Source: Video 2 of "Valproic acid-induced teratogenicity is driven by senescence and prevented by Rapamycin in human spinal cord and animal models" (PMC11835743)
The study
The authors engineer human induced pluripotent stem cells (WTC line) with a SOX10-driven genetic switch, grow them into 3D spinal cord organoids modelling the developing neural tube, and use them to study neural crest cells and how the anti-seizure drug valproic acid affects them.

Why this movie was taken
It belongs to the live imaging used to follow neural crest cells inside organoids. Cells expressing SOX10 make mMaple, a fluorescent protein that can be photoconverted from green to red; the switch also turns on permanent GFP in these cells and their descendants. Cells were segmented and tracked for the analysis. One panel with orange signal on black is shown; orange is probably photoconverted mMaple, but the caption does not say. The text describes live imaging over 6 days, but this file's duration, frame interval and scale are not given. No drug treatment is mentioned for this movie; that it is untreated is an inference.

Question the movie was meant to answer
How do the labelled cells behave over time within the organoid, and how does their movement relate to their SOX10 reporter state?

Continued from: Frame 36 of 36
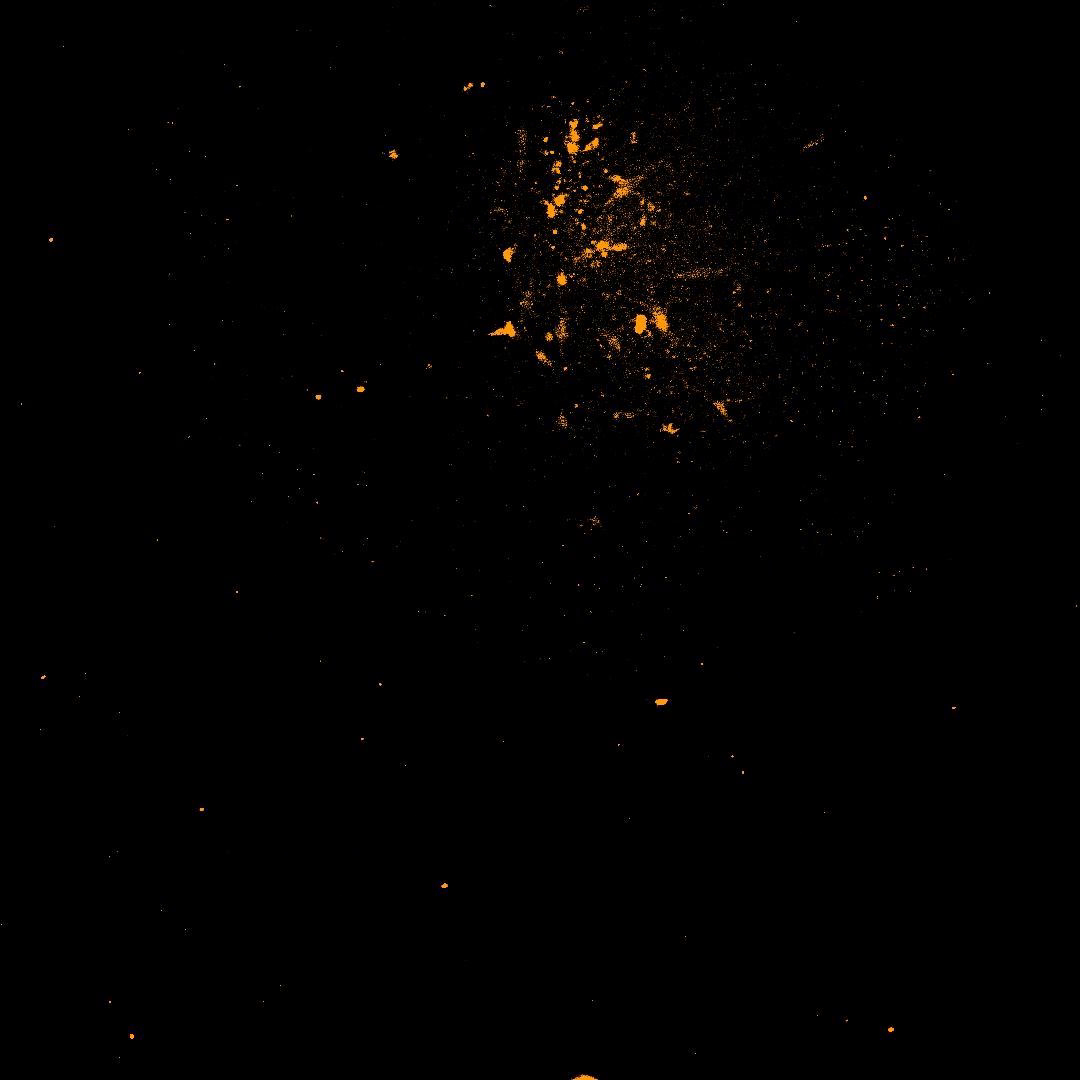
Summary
SOX10-labelled, crest-like cells leave a persistent cord individually, crawling by probable actin-driven protrusion and contraction. Two frames are out of order: frame 1 belongs between 13 and 15, and frame 14 between 24 and 25. The companion recording of the same organoid (Video1) confirms the order 2–13, 1, 15–24, 14, 25–36, three runs of twelve.

From frames 2 to 5 the cells are mesenchymal, and one front cell advances behind a long process. It turns by frame 7 and has probably divided by frame 8. One presumed daughter stalls, moves on by frame 15, reaches an outlying cluster near frame 25 and then almost stops. The other returns to the cord by frame 24. Flank cells advance, turn or rejoin. The converted signal brightens jointly at the start of the second and third runs, probably through renewed photoconversion. The cluster that lights up at frame 25 was already there in the companion recording. By frame 36 compact cells lie farther out on the flank, yet the upper cord persists. Times are frame numbers because the interval is unknown.

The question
The movie answers this partly. Labelled cells are independent, intermittent migrants: they protrude and step (frames 3–7), divide or reverse (8–10), exchange with the cord (20–24) and still leave it late (31–36). Net dispersal is modest.

How movement relates to SOX10 state stays open. One contrast is suggestive: the second group loses nearly all converted mMaple by frame 25 and does not regain it at either joint brightening, yet it stays bright and compact in the companion channel. Cells of the cord regain signal and keep migrating. That fits SOX10 shutdown with the GFP lineage mark retained, but uneven converting light would look similar. Dimming of single cells cannot be read as SOX10 loss, because depth, dilution and protein turnover also matter.

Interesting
First, migrating cells may divide without leaving the migratory state (frames 7–8 and 26–31), and the front cell's daughters took opposite courses. In zebrafish trunk crest, a dividing leader gives a distal daughter that stays leader and a proximal one that becomes a follower (PMC9214262). Something similar may occur here. Confidence is moderate for division and low for fate; a nuclear marker with a short interval would test it.

Second, a slender cell becomes small round bodies by frame 5, and similar bodies persist to frame 16 in both recordings. This could mean apoptosis with slow clearance, perhaps because phagocytes such as microglia are scarce. Confidence is moderate for death, low for the cause; a live caspase reporter and added microglia would test each.

Third, the outlying cluster loses its converted mMaple within two frames (25–27) while its cells remain in the companion recording and cord cells stay bright. Protein turnover or cell replacement may be faster there. Confidence is low because blur grows at the same time. Volumetric imaging of both mMaple forms after a timed, even conversion would test this and the second group's SOX10 state.

